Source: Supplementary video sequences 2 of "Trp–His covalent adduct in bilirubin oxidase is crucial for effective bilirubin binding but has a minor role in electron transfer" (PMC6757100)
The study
The authors use crystal structures, point mutants and enzyme kinetics to ask what a covalent link between Trp396 and His398, next to the type 1 (T1) copper, does in substrate binding and oxidation.

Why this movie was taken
It accompanies preparation of crystals for X-ray analysis. Purified protein crystals (no cells) were soaked in reservoir solution (succinic acid, polyethylene glycol 3350) with 10 mM potassium ferrocyanide, a substrate, and cryoprotectant. The stated soak before freezing was 90 s. Two videos cover wild type and the W396A mutant (Trp396 replaced by alanine); from the order in the text this is probably W396A, but no label confirms it. Single colour view of a crystal in a drop. No dye is mentioned; the enzyme's own blue colour comes from its T1 copper site (absorption near 600 nm), with Cu2+ acting as electron acceptor. Frame interval, total time and scale are not given; many frames are repeats (about 30 distinct of 450).

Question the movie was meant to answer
Does the appearance of the crystal change during soaking with the substrate, and if so, how?

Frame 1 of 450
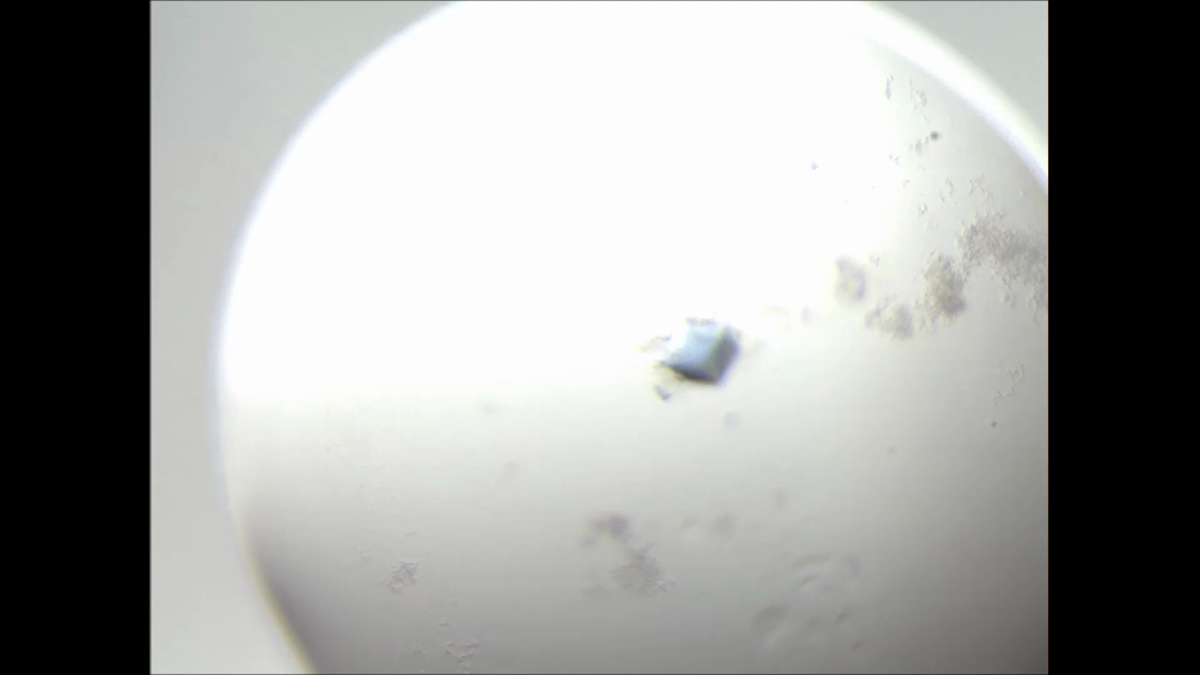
The object being filmed is a single crystal of bilirubin oxidase, a multicopper oxidase, in which vast numbers of identical enzyme molecules are packed around solvent channels wide enough for small ions to diffuse in. From work on this enzyme family, the T1 copper near the protein surface takes electrons one at a time from the substrate and passes them through a Cys-His path to a cluster of three coppers, where four electrons reduce O2 to water. Oxidised T1 Cu2+ absorbs strongly near 600 nm through charge transfer from its cysteine ligand, and Cu+ does not, so the crystal's tint serves as a built-in redox gauge. Ferrocyanide should drain that tint if it reduces T1 faster than electrons move on to oxygen. In the W396A mutant, probably the one here, the Trp396–His398 link beside T1 cannot form, so the soak tests whether electrons still enter.

The crystal is sharply faceted and distinctly tinted against the nearly colourless drop, so its lattice looks intact and much of its T1 copper is probably still Cu2+. Whether ferrocyanide has already reached it cannot be told from this frame. The granular clumps nearby are probably precipitated protein and lack an obvious T1 tint, though they are thin.

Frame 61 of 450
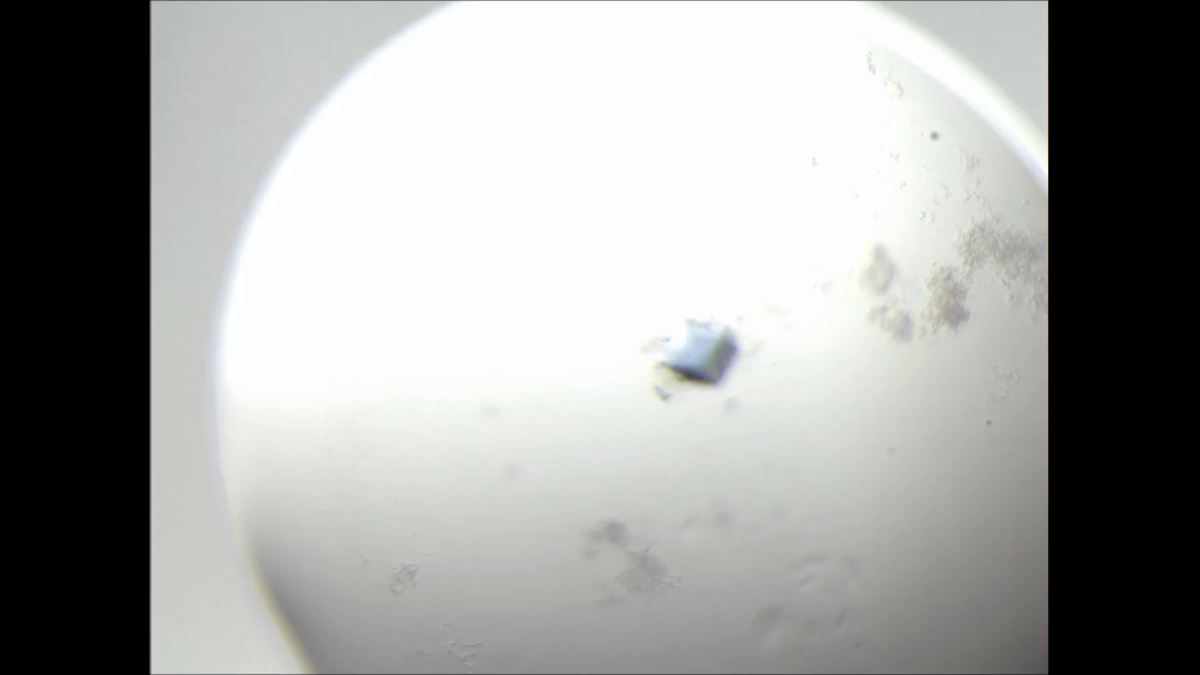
The crystal's T1 sites stay largely oxidised over this interval. The crystal keeps its tint, and any slight paling on its faces is no larger than the shifts caused by changing light and focus, so it can't be read as net reduction to Cu+. Its facets stay sharp with no visible cracking, so the lattice is tolerating the solution so far.

The simplest reading is that ferrocyanide has not yet reached the enzyme: the liquid's own faint cast is just as constant as the crystal's tint, so neither substrate nor product is seen arriving. Steady tint alone would not prove that no electrons are entering. Ferrocyanide could be diffusing through the solvent channels, T1 could be reduced only as fast as the three-copper cluster passes electrons on to O2, or the reaction could be slow or weakly favoured in this variant. Without a time scale, these frames can't separate those cases from a crystal still waiting for its substrate.

The solution itself is moving: the loose aggregate nearest the crystal drifts away from it toward the other clumps, mostly early in the interval, while the crystal stays put. Such flow would help renew solution at the crystal surface.

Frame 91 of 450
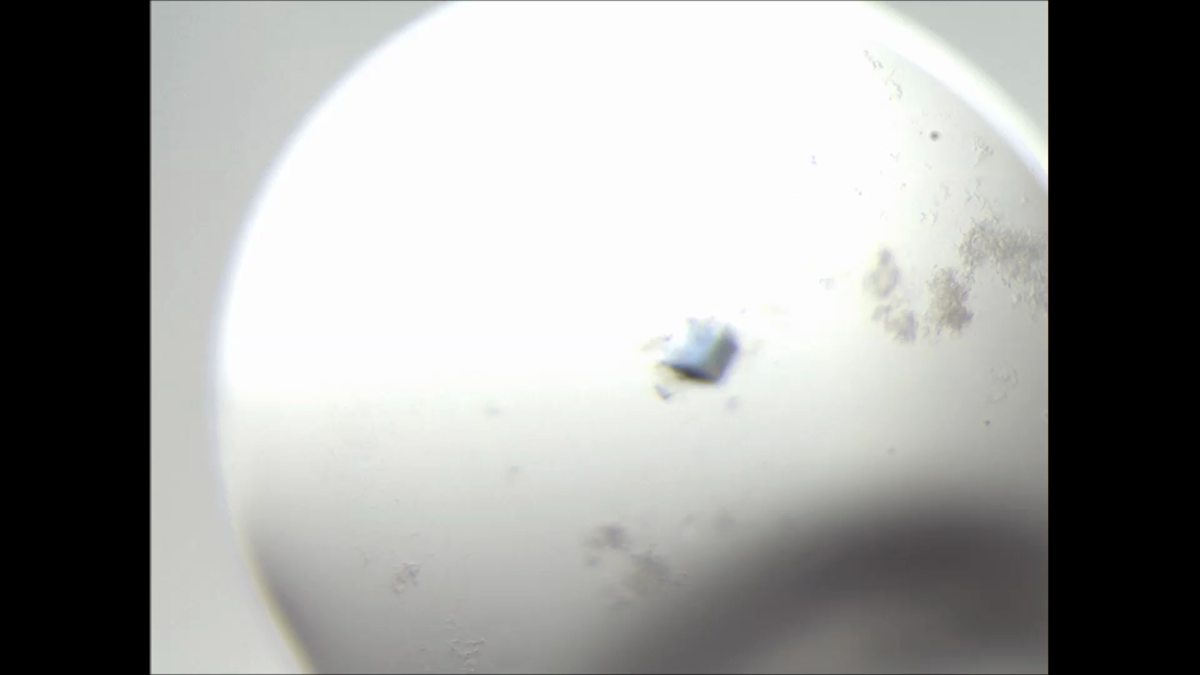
The crystal's T1 coppers remain largely Cu2+, with no net reduction visible: the crystal keeps its tint and sharp facets right up to the moment a large, out-of-focus dark object comes in over the drop. Its broad curved edge with a paler centre suggests a pipette tip or other handling tool held above the focal plane, not anything formed by the protein. This early in the movie, it is more likely to be delivering solution than harvesting the crystal, but the frames don't show which.

If it is bringing the ferrocyanide, the enzyme has not yet met its substrate and these frames are the resting, oxidised baseline against which any later paling can be judged. The crystal and nearby aggregates have barely moved, so there is no sign yet of a strong inflow reaching them.

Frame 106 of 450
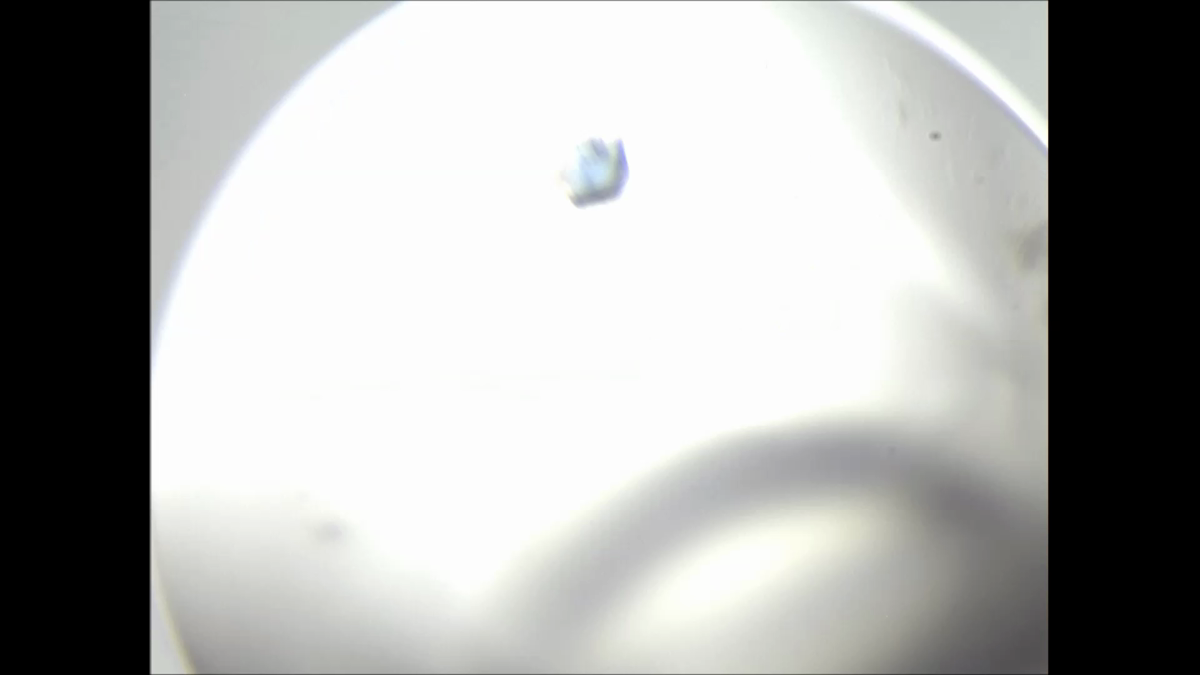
The crystal has probably just met ferrocyanide, and its T1 coppers have not yet been visibly drained of Cu2+. The drop has spread outward, the loose aggregates have been swept from their places, and the crystal itself has been carried off and turned to show different faces. All this points to liquid being added by the tool, supporting delivery over harvesting. The added liquid is presumably the soak, although nothing in the frames identifies its contents.

The crystal remains tinted. It looks somewhat paler, but it is seen through a new orientation against a brighter, saturated background, so the change in optical path and lighting could account for that. Its outline is still angular, with no clear sign of the lattice dissolving.

If this is the substrate's arrival, the steady tint before it was the resting state and says nothing about turnover. From here, ferrocyanide must diffuse through the solvent channels, so any bleaching should lag behind mixing and probably begin near the crystal surface.

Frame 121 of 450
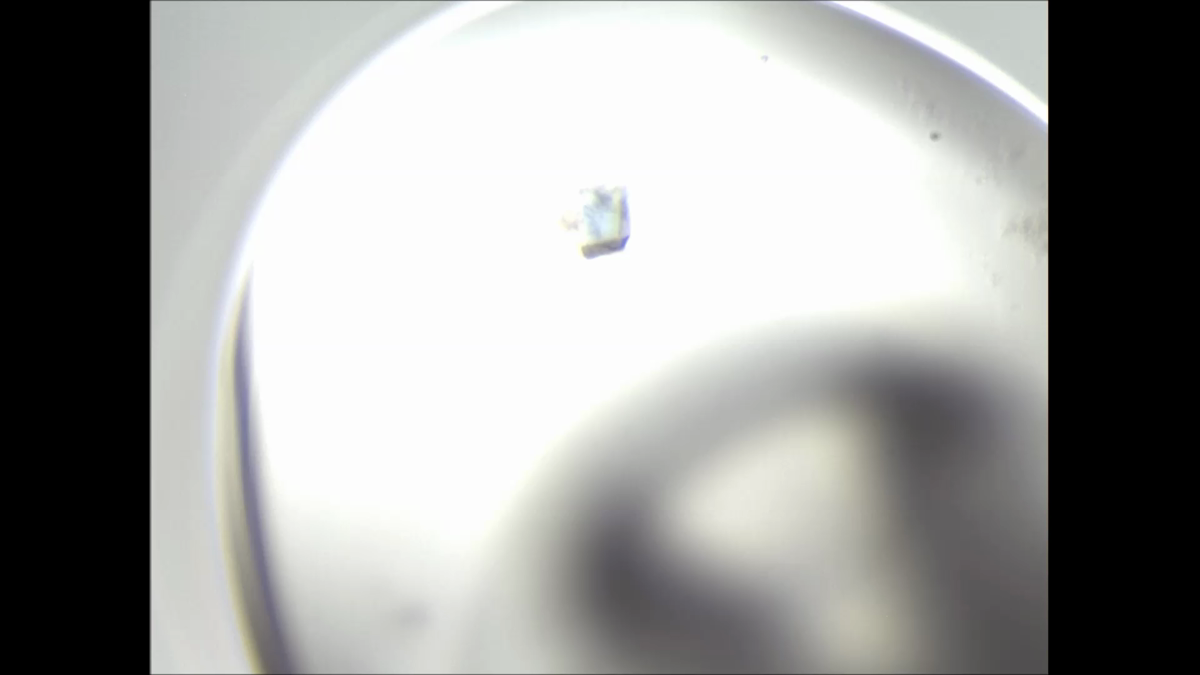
The crystal's T1 coppers are probably starting to pass from Cu2+ to Cu+, though this interval alone doesn't prove it. The crystal has turned only partly, so the same streaked broad face can be followed, and its tint is weaker by about a quarter while the face transmits more light. The remaining tint still covers that face, whereas the narrow side faces look neutral. Outer molecules meeting ferrocyanide first could produce such a pattern, but thin edges of a tilted crystal would also look paler, and the saturated background blurs the comparison. Many T1 sites are therefore probably still oxidised.

The lattice has tolerated the disturbance: the facets and corners are crisp, with no obvious cracking or dissolution. The tool is still over the drop, whose edge has bounced back from its outward bulge to near its earlier line and now carries a dark shaded rim. The crystal has moved only a short way, so liquid is still being pushed about and mixing is probably continuing. Paling that persists once the tool leaves and the crystal settles would favour reduction outpacing reoxidation by O2.

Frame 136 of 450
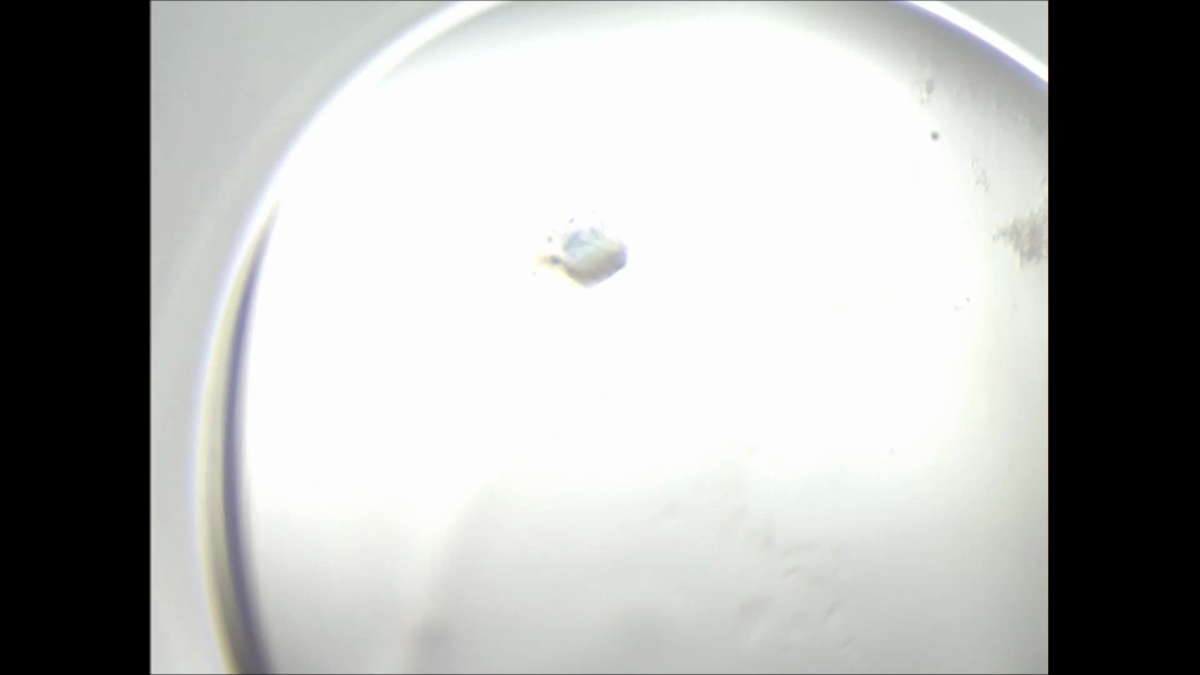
Some of the crystal's T1 copper is still Cu2+ after the tool has withdrawn: a faint tint persists over one part of the crystal, while the rest is nearly colourless. The tool left the crystal behind in a drop whose edge has spread a little further, which strengthens the case that it delivered liquid, presumably the ferrocyanide soak.

The test proposed in the last note, whether paling outlasts the tool, is not settled. The crystal has turned again, and the background is still saturated, so the uneven tint could mark partly reduced T1 sites or simply a longer light path through one part of the crystal. Weak tint would also fit a steady state in which O2 reoxidises the enzyme almost as fast as ferrocyanide reduces it.

The crystal remains angular, but small specks lie against one side. They are probably clinging precipitate, some of which was already there, though chips from handling are possible; no general dissolution is evident.

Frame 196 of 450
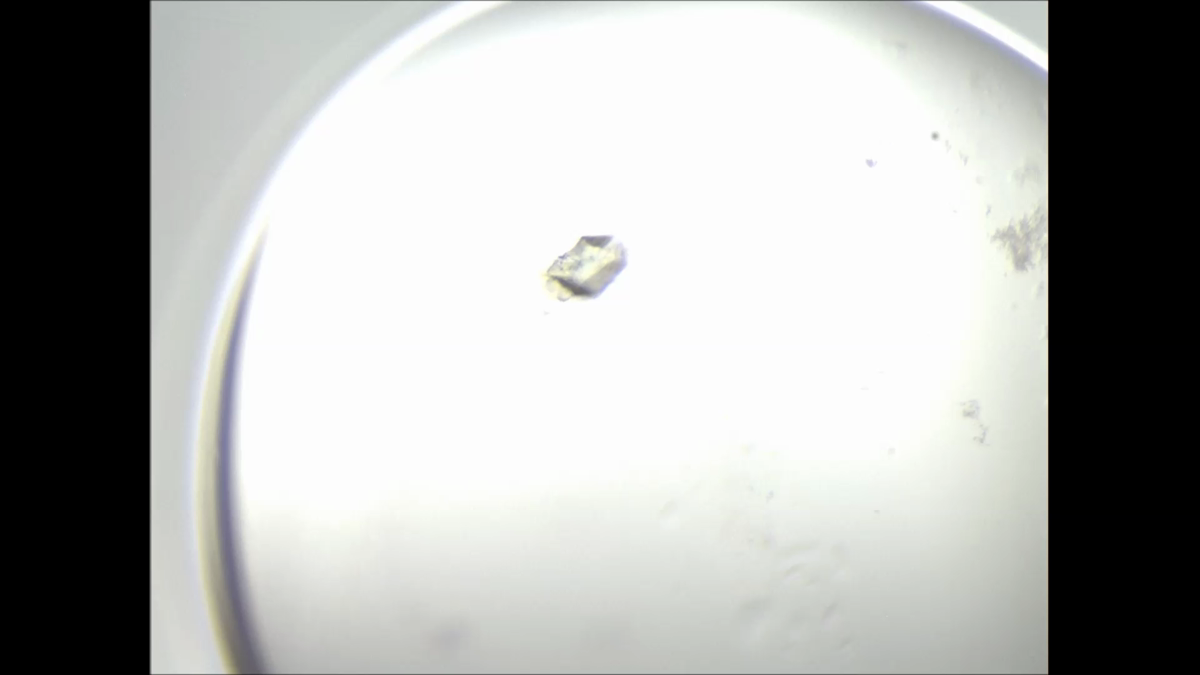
Most of the crystal's T1 copper has probably gone to Cu+, so ferrocyanide seems able to pass electrons to the enzyme faster than O2 takes them away. Some of the loss coincides with a last turn of the crystal, but the key evidence comes afterwards: with the crystal settled and in focus, the tint left on the broad face keeps draining away until only faint flecks in its middle remain. A fading that continues in nearly the same pose and under steady light can't come from tilt. The total loss since the soak still can't be measured, because the pose changed and the background is saturated.

A faint warm cast emerges on the crystal as the T1 tint goes. It comes mainly from light that T1 Cu2+ had been absorbing now getting through, while absorption at shorter wavelengths hardly changes. So the cast fits unmasking of an underlying colour better than ferricyanide, the oxidised product, building up inside. Edge fringing may add to it, but a fixed fringe would not grow like this.

Facets remain well defined, so the lattice survives. Rounded bits at one end are probably attached precipitate. Loose aggregates still drift, so the liquid keeps moving slowly around a stationary crystal.

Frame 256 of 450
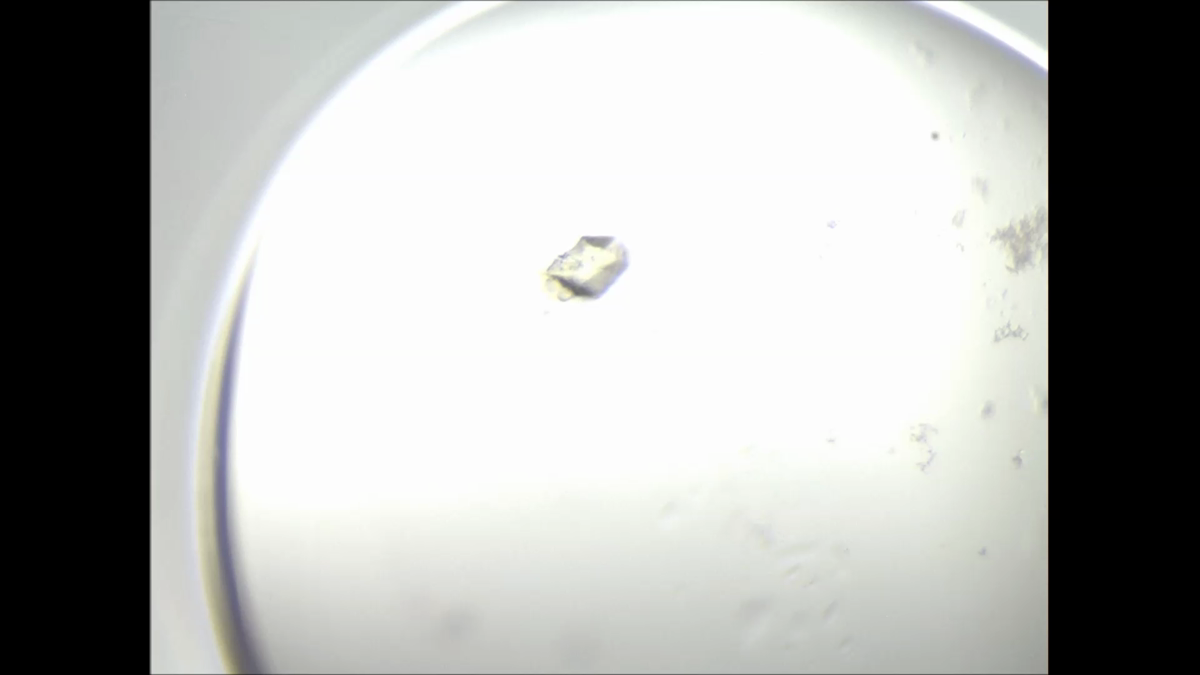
The crystal's T1 copper stays mostly reduced, and the last of its visible Cu2+ tint fades. The crystal holds the same position and pose throughout, so its faces can be compared directly: the broad face passes steadily more of the light that oxidised T1 absorbs, its tinted flecks turn grey, and no tint returns. A change in light path is a poor explanation. Electrons from ferrocyanide therefore still seem to reach T1 at least as fast as they leave toward O2. Oxygen running low inside the crystal could help hold this state.

The warm cast strengthens on the crystal's faces and then levels off, easing slightly on the broad face, while the attached bits change little. It follows the loss of T1 absorption, so unmasking explains it better than trapped product. The surrounding liquid, by contrast, becomes very slightly warmer toward the drop's far side while the field outside the drop stays constant. This may be the first sign of ferricyanide accumulating in solution, though the change is near the camera's limit.

The facets stay sharp, so reduction is not visibly disrupting the lattice. Slow flow continues, carrying some loose aggregates inward from the drop's far side.

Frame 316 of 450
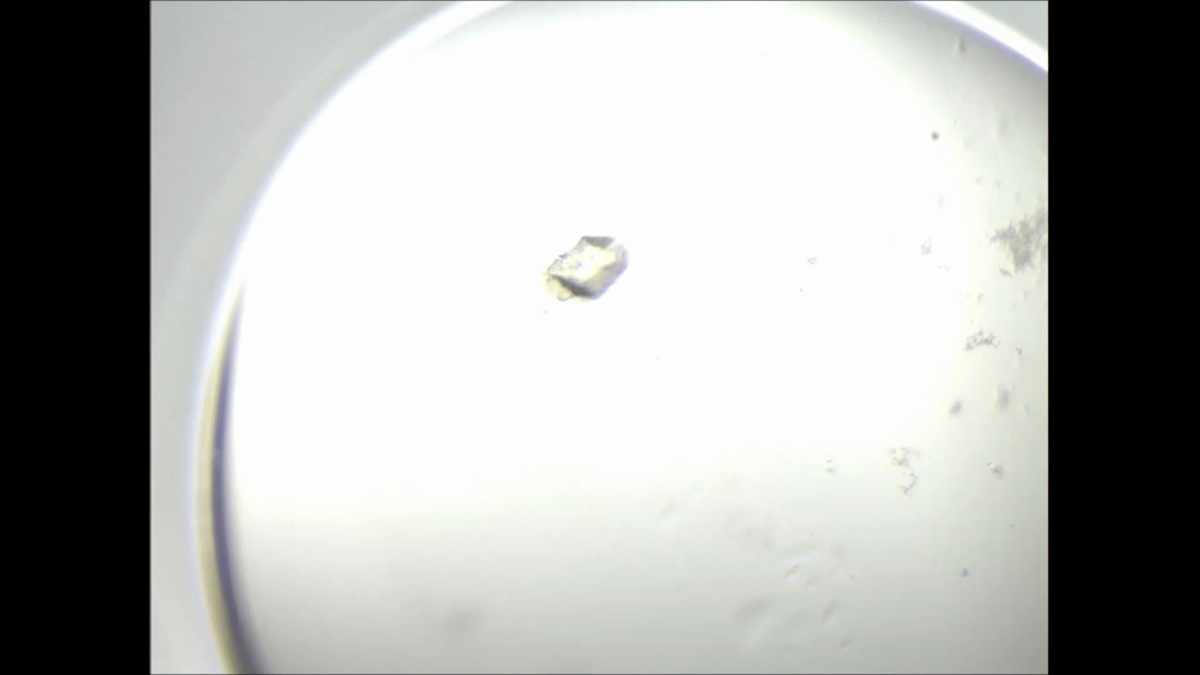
The crystal seems to have reached a steady redox state, with most T1 copper probably still Cu+, while the liquid around it slowly changes. The crystal keeps the same pose and focus, and no T1 tint returns, so reoxidation by O2 is not visibly overtaking electron delivery from ferrocyanide, although a small Cu2+ fraction would be lost in this bright light.

A bleached steady state need not mean turnover has stopped, and the liquid suggests that oxidation of ferrocyanide continues: toward the drop's far side it grows gradually warmer, losing short-wavelength light only, while the field outside the drop does not change. Ferricyanide, which absorbs near 420 nm, would do this. It could be leaving the crystal as electrons pass through to O2, but dissolved or precipitated enzyme, or slow oxidation in air, could also make it, and saturation hides any gradient next to the crystal. Inside the crystal the cast does not deepen, so product is not visibly retained there.

The facets and attached bits are unchanged, so the lattice is holding. Small loose aggregates drift slowly past the larger clump, which barely moves, so weak flow continues in the drop without shifting the crystal.

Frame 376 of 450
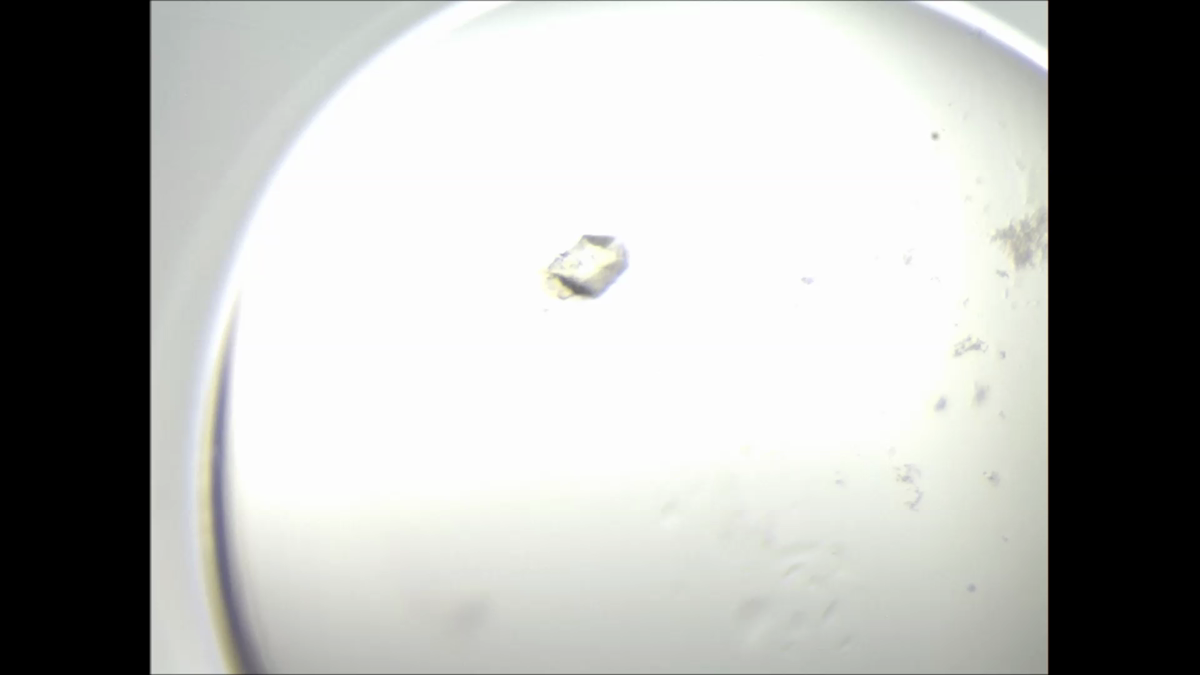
The crystal's T1 copper is probably still mostly Cu+: it holds its pose and no T1 tint returns, so electron supply from ferrocyanide still appears to match or exceed removal by O2. The broad face becomes brighter and loses most of its warm cast, although it is now close to saturation, while the darker side face keeps its cast unchanged. Neither suggests product collecting in the crystal. The surrounding liquid goes on warming, so ferricyanide is probably still being formed in the drop and leaving any crystal sites where it is made.

A lasting loss of tint could also arise if copper left the T1 site or its geometry were disturbed. The intact facets argue against gross lattice damage, but they cannot rule out a local change at the metal. Return of the tint after substrate is washed out in air would favour reversible reduction, but the movie has not shown that test. If this is W396A, the bleaching suggests that electrons can enter T1 without the Trp396–His398 link, but says nothing about how its rate compares with wild type.

Several loose aggregates creep inward toward the crystal while others near the drop's lower side move differently, so a weak circulation persists and may slowly renew substrate and oxygen.

